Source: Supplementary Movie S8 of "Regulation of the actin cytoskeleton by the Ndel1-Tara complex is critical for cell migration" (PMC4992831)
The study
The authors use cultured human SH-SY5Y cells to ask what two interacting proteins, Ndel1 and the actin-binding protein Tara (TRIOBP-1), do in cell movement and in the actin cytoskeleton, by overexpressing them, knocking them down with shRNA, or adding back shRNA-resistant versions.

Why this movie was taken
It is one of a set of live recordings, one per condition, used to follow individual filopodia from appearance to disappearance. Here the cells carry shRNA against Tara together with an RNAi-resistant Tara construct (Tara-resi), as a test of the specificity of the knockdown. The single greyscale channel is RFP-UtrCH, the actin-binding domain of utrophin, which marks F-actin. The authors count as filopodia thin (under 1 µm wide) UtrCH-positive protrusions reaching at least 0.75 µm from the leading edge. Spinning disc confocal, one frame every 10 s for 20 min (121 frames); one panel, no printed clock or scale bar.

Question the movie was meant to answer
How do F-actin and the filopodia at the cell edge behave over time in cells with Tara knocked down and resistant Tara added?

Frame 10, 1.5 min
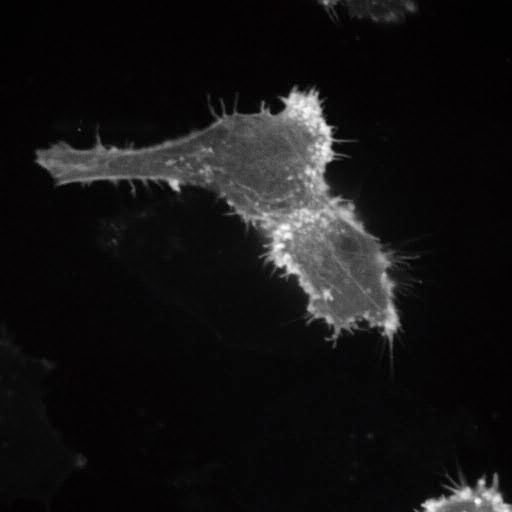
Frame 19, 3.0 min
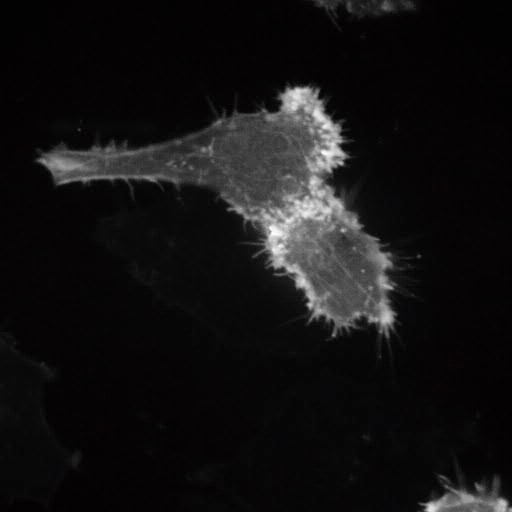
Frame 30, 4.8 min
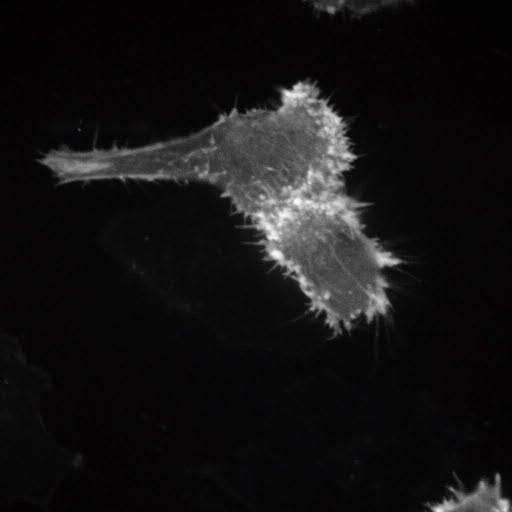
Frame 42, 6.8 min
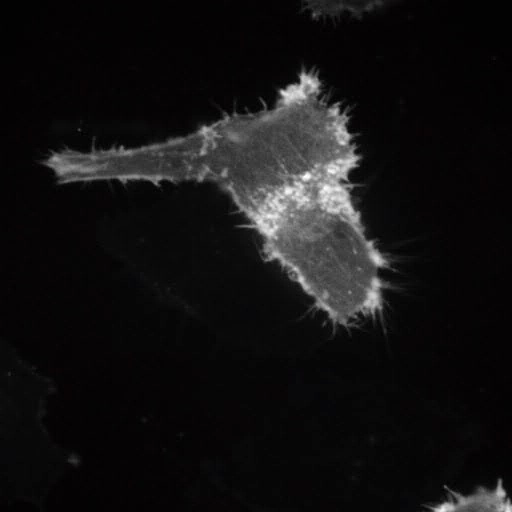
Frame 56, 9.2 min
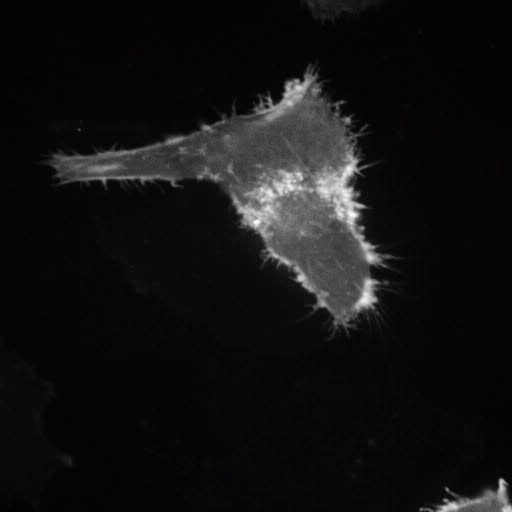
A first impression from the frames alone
The nucleolus-like dark spot may be one object that travels to the old waist, so the two-lobe merger could be nuclear translocation. Seen: a UtrCH-poor spot lies inside the outer flank of the lower lobe from about 0.5 to 7 min, well below the notch. A similar spot is visible from about 13.5 min, higher up. By 20 min it has moved further toward the level of the old waist. By eye, the early and late positions fall on one smooth path at similar slow speed, and static debris in the field shows no matching drift. Known: Ndel1, Tara's partner, acts in dynein-dependent nuclear movement in neurons. Inference: a nucleus moving up into the constriction would widen the waist, clear the belt from below and straighten the outline, in the order seen. The notes treated the belt, the merger and the spot separately. The spot was not visible between about 7 and 13.5 min, so its continuity is a guess, and it could instead be a vacuole.

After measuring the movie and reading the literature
Dark spots likely nucleoli; nuclear travel not shown
In the single two-lobed cell available, an early and a late dark spot, probably nucleoli, do not lie on one smooth path, and spots appearing late are common in the study's other movies, so travel of the nucleus into the cell's waist is not demonstrated.

What cannot be tested comes first: whether the early and late spots are one object. The spot is lost under the actin belt, there is no DNA label, z-stack or focus record, and only one cell of this shape exists among the six movies examined (1 of 1 cell for everything about the path).

The spots are real. The early spot (frames 2-46) and the late spot (frame 85 on) are mostly darker than 98% of random interior points; at frames 65-80 the late spot is borderline. Debris stays still. The reader missed a second late spot below the first.

The claimed smooth, slow path was measured and not found. The early spot moves left and up; the late one up and slightly right. Joining them needs two to three times the speed of either window, and the early trend ends about 20 px below the late spot at frame 83. While the early spot is visible it stays 87-88 px from the lower tip, so it is carried with the retracting lobe. About 19 of 27 px of relative shift falls in the gap; about 7 px falls in the weak start of the late window, which favours some real movement. One tracker joins the spots and the other does not, and such trackers also wander in other movies, so neither counts. The notch had lost more than half its area by frame 45, before any relative shift, which speaks against the nucleus causing the merger.

Other movies suggest a plainer account. In Tara knockdown (S6), two round holes lie in an outlined oval beside a granular zone, as nucleoli would, and one deepens with time. Spots emerge late in 3 of 5 movies (S1, S2, S9), sharpen in a fourth (S6) and are unclear in S7, though by contrast alone S1 and S2 barely beat their own texture. S9 shows neighbours coming into view as filopodia fade; S8 shows stress fibres giving way to a smooth interior. I infer nucleoli revealed by a changed section and a clearing belt. Against this, debris does not dim, bleaching may contribute, the S8 pair drifts apart from about 34 to 47 px, and the early spot is dark already in the ventral plane.

Cause and mechanism, including any role of Tara, Ndel1 or dynein, are untested. The paper uses these movies only for filopodia. The nearest paper opened describes nuclear motion in glioma cells. Nothing new is demonstrated; a short hidden nuclear step remains possible.

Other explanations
A. One nucleolus really moves to the waist (about 20%). For: similar size and contrast, both near the right flank, 7 px relative gain in the late window, backward link. Against: direction and speed differ across the gap; forward link fails. As the CAUSE of the merger about 8%: the right notch had already fallen from 2207 to 952 px by frame 45, with no spot shift relative to the tip, and belt clearance starts left of the spot. Against that use of the notch: it later rises again (306 to about 1400 px) because the upper corner protrudes.
B. Early spot becomes late spot 2 while spot 1 is uncovered (about 20%, within the best explanation). For: y 232-240, forward tracker. Against: spot 2 is at texture level before about frame 105.
C. Early spot is a vacuole or cortical hole unrelated to the late ones (about 20% outside, partly within, the best explanation). For: ring with bright centre at frames 4-6, in the stress-fibre plane. Against: size and contrast match the late spot.
D. The lobes are two cells: not excluded, no membrane or DNA label; no test run.
E. Noise or stage drift: rejected.

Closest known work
PMC3972233 (opened at keyword passages) is nearest: nuclear motion in patterned C6 and U87 glioma cells, dynein-dependent in C6, actomyosin-driven and coupled to cell motion in U87. Same: nuclear position in elongated tumour cells, nucleus moving with the cell. Differs: tracked nuclei, at least 14 h, inhibitors; no two-lobe merger, Tara or Ndel1.
PMC10214854 (opened at keyword passages): UtrCH probe in zebrafish embryo nuclei; passages read do not cover nucleoli.
PMC10776482 (listing only): NDEL1 in neuronal nucleokinesis.
PMC5996455 (listing only): TRIOBP review.
Left as new: nothing demonstrated; only the untested possibility of a nuclear step in a Tara-rescued cell.

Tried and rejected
Forward/backward tracking: disagree. LoG linking: jumps between belt-edge minima. Row-width waist: pinned at the range end, replaced by notch area. Kymograph: saturated by belt. S6 drift check by debris: no stable landmark, so S6 displacement is not quoted. Backward tracking in S1, S2, S9: S1 and S9 tracks wander before about frames 45-60, and S1's late contrast (0.72) is close to its texture 2nd percentile (0.74); S2's (0.72) lies within its texture 2nd-10th percentile (0.69-0.77), since that null includes the bright granular zone; those identifications rest on the images as well. A check gave no output and was rerun as a check. The first version of this report called the finding an artefact; the section change is inferred, so that label was dropped.

